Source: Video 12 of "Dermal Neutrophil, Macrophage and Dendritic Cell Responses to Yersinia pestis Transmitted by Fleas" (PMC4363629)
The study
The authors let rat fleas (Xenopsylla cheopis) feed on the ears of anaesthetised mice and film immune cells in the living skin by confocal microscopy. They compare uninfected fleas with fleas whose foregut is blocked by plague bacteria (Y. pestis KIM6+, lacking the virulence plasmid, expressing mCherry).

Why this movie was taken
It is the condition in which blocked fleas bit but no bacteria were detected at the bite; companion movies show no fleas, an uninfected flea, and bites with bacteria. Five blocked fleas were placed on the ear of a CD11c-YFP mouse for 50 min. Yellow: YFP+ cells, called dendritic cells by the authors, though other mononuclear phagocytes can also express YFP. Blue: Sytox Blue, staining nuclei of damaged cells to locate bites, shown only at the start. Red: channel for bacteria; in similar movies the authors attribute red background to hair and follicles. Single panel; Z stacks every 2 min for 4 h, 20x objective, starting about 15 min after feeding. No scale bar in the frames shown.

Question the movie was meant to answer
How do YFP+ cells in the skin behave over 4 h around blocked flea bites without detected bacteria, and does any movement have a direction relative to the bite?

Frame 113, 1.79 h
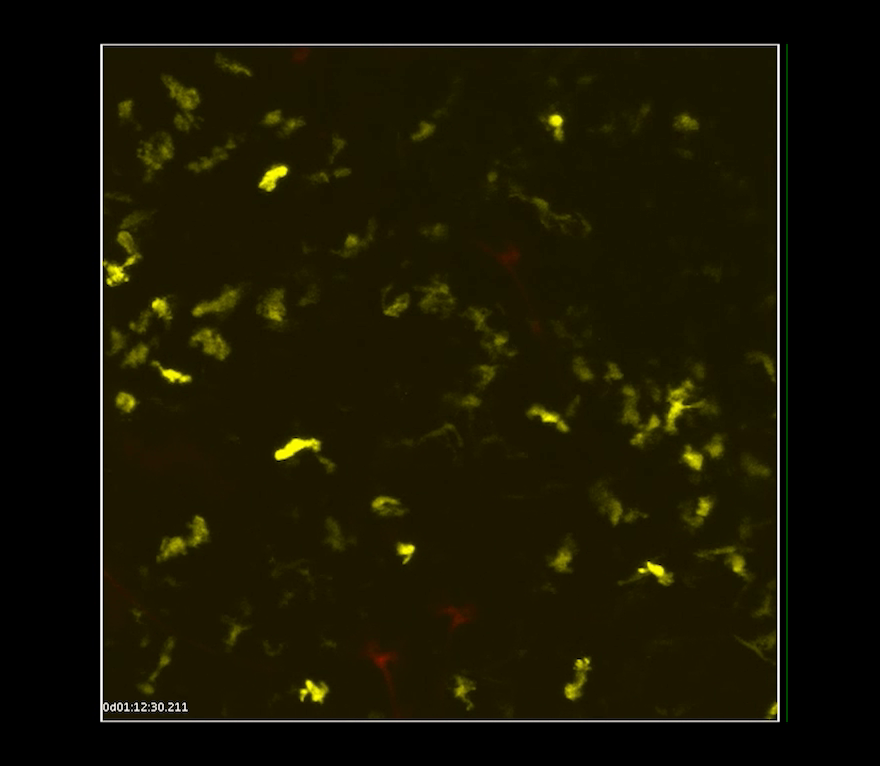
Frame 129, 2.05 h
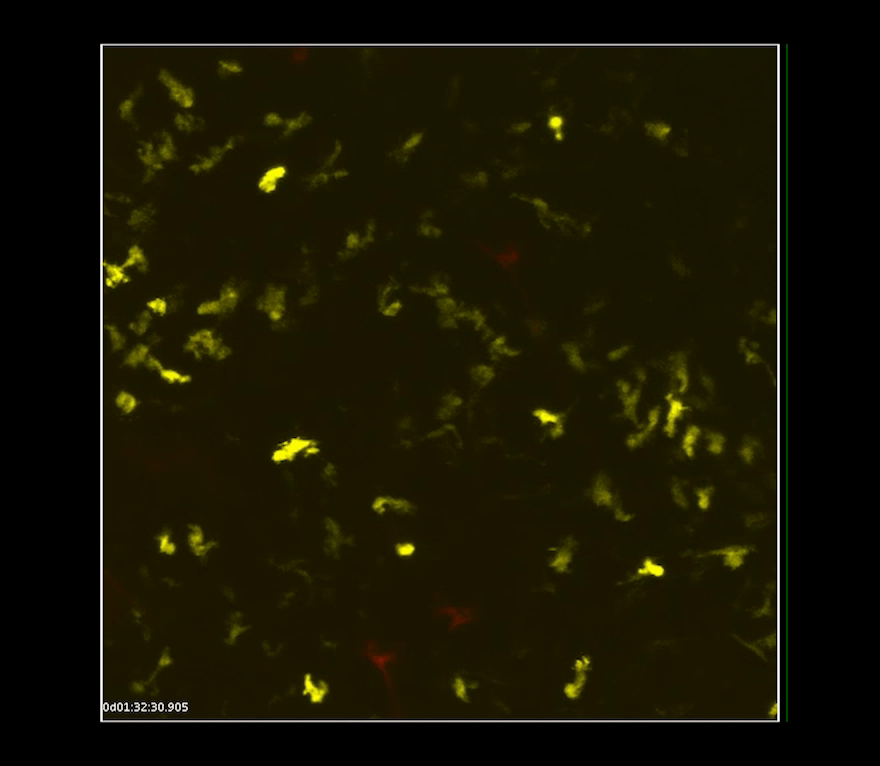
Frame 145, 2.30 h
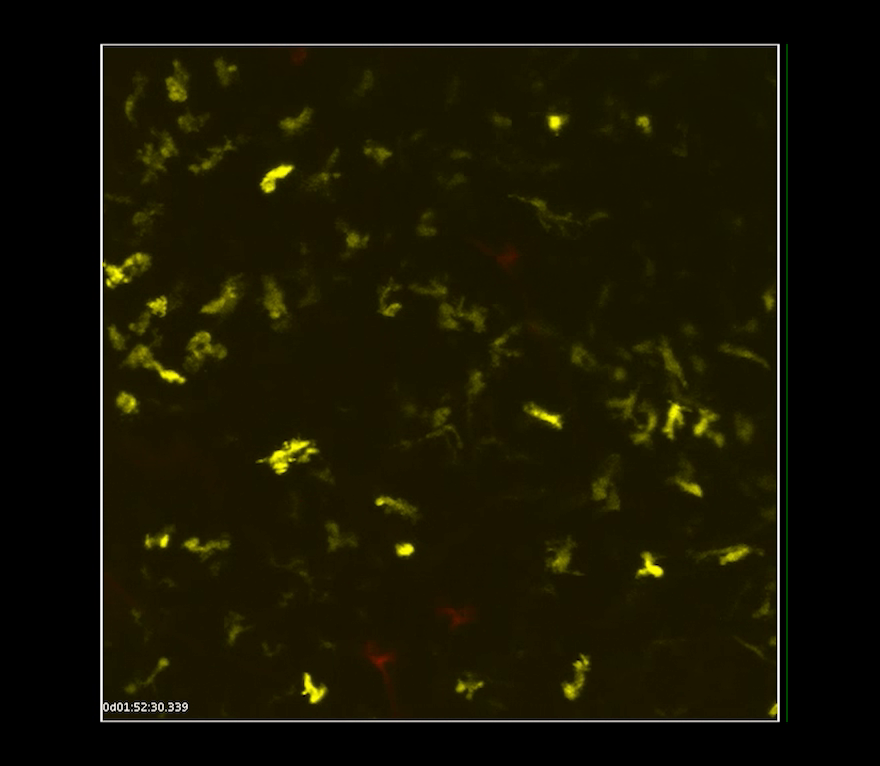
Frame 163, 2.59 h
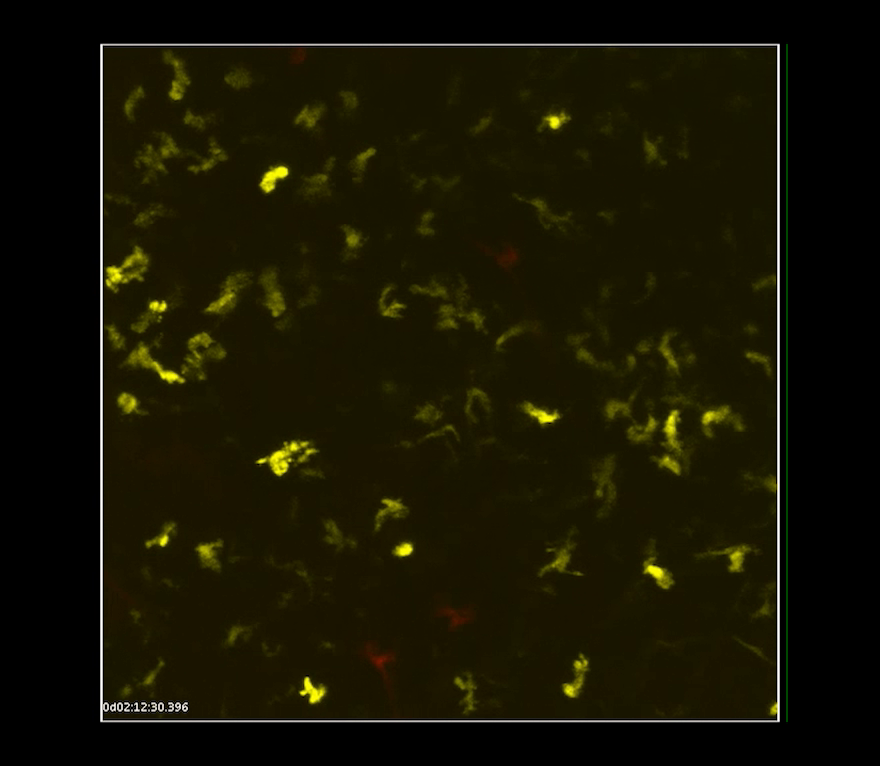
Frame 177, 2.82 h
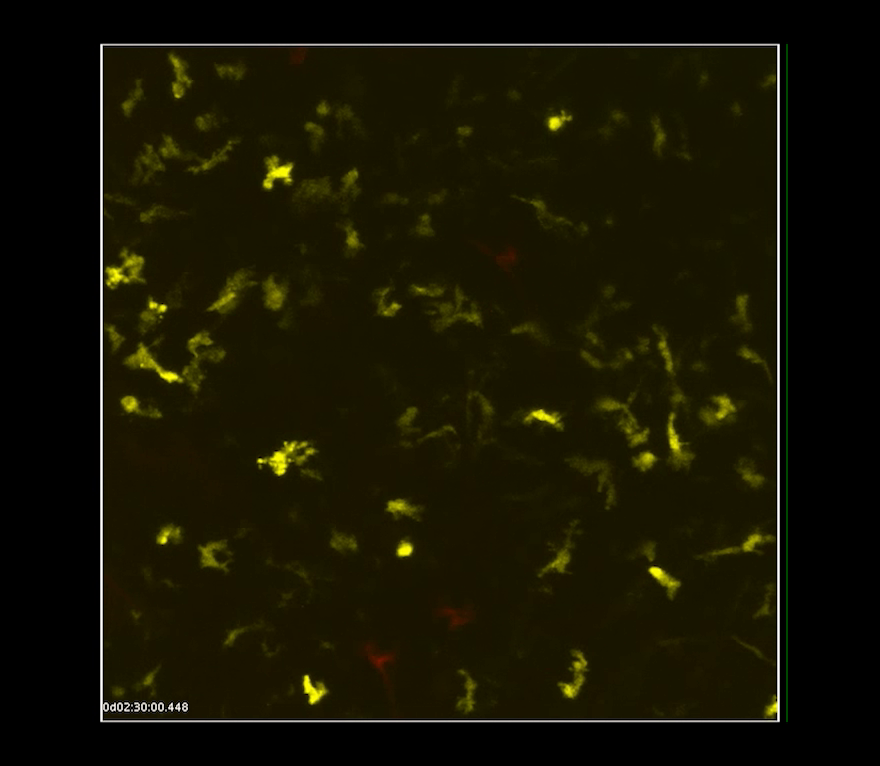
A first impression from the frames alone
A large bright YFP+ cell breaks into knobs and fixed fragments over about 2 h. Seen: the smooth elongated cell becomes knobby between about 1:12 and 1:40, turns into a coarse irregular cluster by about 2:00, then separates into a small body and puncta that remain nearly in place to 4:00. Bright area falls by about 80% by my earlier measurement. Apart from another bright profile that dwindles near the side edge, neighbours keep reshaping without breaking up. Inference: slow apoptosis-like or other death with fragmentation is likely. A strongly thinning dendritic cell, phototoxic injury of the brightest reporter cell, or YFP-negative phagocytes pulling it apart could look similar. If it died, local dendritic cell loss near a blocked-flea bite would be worth knowing, since these bacteria lack the virulence plasmid and its injected toxins.

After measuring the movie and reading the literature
A skin immune cell crumbles into stationary beads
In living mouse skin bitten by plague-blocked fleas, 1 of about 14 bright immune cells followed in this movie swelled, broke into lumps and a short row of beads, and left fading fragments that almost stopped moving, most probably because it died, though no death marker was filmed; 1 of 34 did much the same in a companion movie.

No death marker, nuclear stain or Z stack is available over time, so the decisive tests for death and for apoptosis cannot be run. What follows is a reading of shape and brightness.

The cell the first reader chose is real and behaves as described: 1 of about 14 bright profiles in this movie. It sits about 200 px from each bite cluster, roughly 0.2 mm by the bar of Fig 6. It stays smooth for over an hour, shows small bumps near frame 121 and knobs and gaps by 129-133. It then spreads by a third before its largest connected piece falls from 556 to 92 px and its signal by 71%. A spike becomes a row of beads which slow and then move no more than about 3 px from frame 203. Five other bright cells do not lose signal comparably; the largest loss is 12%.

A second example, 1 of 34 profiles in S11, goes from compact to lobed to beaded to puncta. YFP+ cells later cross the remains and the main fragment is no longer recognisable, although projection could hide it. I take death with disassembly as the best account, about 75%, and apoptosis as about even. Blebbing and beads on a string are published for dying monocytes in culture (PMC4490561). Not all measurements fit simple apoptosis: area and signal first rise, the central body keeps shifting, and a faint blue excess in the cell at the start is unexplained. Neutrophils, laser damage or extreme thinning remain open.

Nothing here ties the event to the bite. Blocked-flea movies gave 2 of 48 and controls 0 of 37, one-sided p about 0.32, one movie per condition, scored by eye. The S11 cell was more than 400 px from the two large bite clusters, with one tiny blue spot nearby. Several cells in control ears round up. The absence of bacteria also rests on imaging: S1 Table has no row for a CD11c-YFP mouse with five fleas.

The authors do not mention the event. Fig 6A shows the cell at 0 h and a remnant at 4 h, while Fig 6B-C count only displacements of at least 30 um. In vivo apoptosis with the same hallmarks is known for neutrophils and eosinophils (PMC10948145) and for neutrophils in skin (PMC7660907). What is left as new is two unmarked examples in YFP+ skin cells: a modest addition to a known process.

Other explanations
1. Pulled apart by unlabelled phagocytes: about 25% as a contributor. For: neutrophils gather at some blocked bites without detected bacteria (S3); dark gaps between lobes. Against: no carried-off pieces seen. Neutrophils were not labelled in S12.
2. Phototoxicity as trigger of death: 20-25%. For: both event cells were near saturation under repeated scans. Against: equally bright neighbours stayed intact. Laser dose untested.
3. Living cell thinning, with links too faint to see: about 15%. For: initial spread, linked pieces. Against: separate, nearly stationary, dimming beads and no recovery by 4 h.
4. Leaving the imaged depth: about 5%. Z stacks were taken and neighbours did not dim.
5. Overlapping cells separating: about 3%. Pieces are small and do not crawl.
6. Injected bacterial toxins: very unlikely; KIM6+ lacks pCD1. Contact with a few undetected bacteria cannot be excluded: 'no bacteria' rests on imaging, because all ten CD11c-YFP mice in S1 Table had six fleas and this mouse had five, so no CFU row matches it.
Rivals 1 and 2 can be true together with death.

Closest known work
Nearest: PMC4490561 (opened by passages). Same: blebbing then beads on a string and separate bodies in dying monocytes. Differs: UV-treated cells in culture. Left as new: two examples of that look in YFP+ cells of living skin, without death markers.
PMC10948145 (opened by passages): in vivo leukocyte apoptosis recognised by blebbing and apoptotic bodies. Differs: neutrophils and eosinophils, lymph node and spleen.
PMC7660907 (opened by passages): blebbing apoptotic neutrophils taken up by dermal macrophages in skin after sand fly bite. Differs: the dying cell is a neutrophil.
PMC2583051 (opened by passages): motile YFP+ dermal dendritic cells; no break-up in the passages found.
PMC2823771 (opened by passages): plasmid-encoded YopJ/P kills macrophages and dendritic cells; the source strain lacks the plasmid.
Not opened, abstracts only: PMC3280984, PMC12817897.

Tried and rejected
An automatic puncta search in four CD11c-YFP movies failed: its peaks were mostly time stamps, borders and compression, and it missed the S11 event, so it is not used as a negative. Bright profiles at frame 60 were instead followed by eye in fixed windows: 14 in S12, 18 of 23 in S9 (five not shown), about 19 in S10, 34 in S11. The lists contain some duplicates, scoring was not blind, dim cells were not followed, and cells that left their window were lost, so these are not rates.
The first reader's second dwindling profile, probably (730,569) in S12, fades without forming beads in the montage; its fate is unresolved. An S10 cell rounded into a smooth ball and did not fragment; several S9 cells rounded up, so control ears are not free of abnormal-looking cells. Bleaching, drift and a display jump were tested and rejected. R-G maps show no distinct red in the fragments. The blue excess at frame 1 is unresolved. A final check of death markers or Z stacks was impossible with the public files.

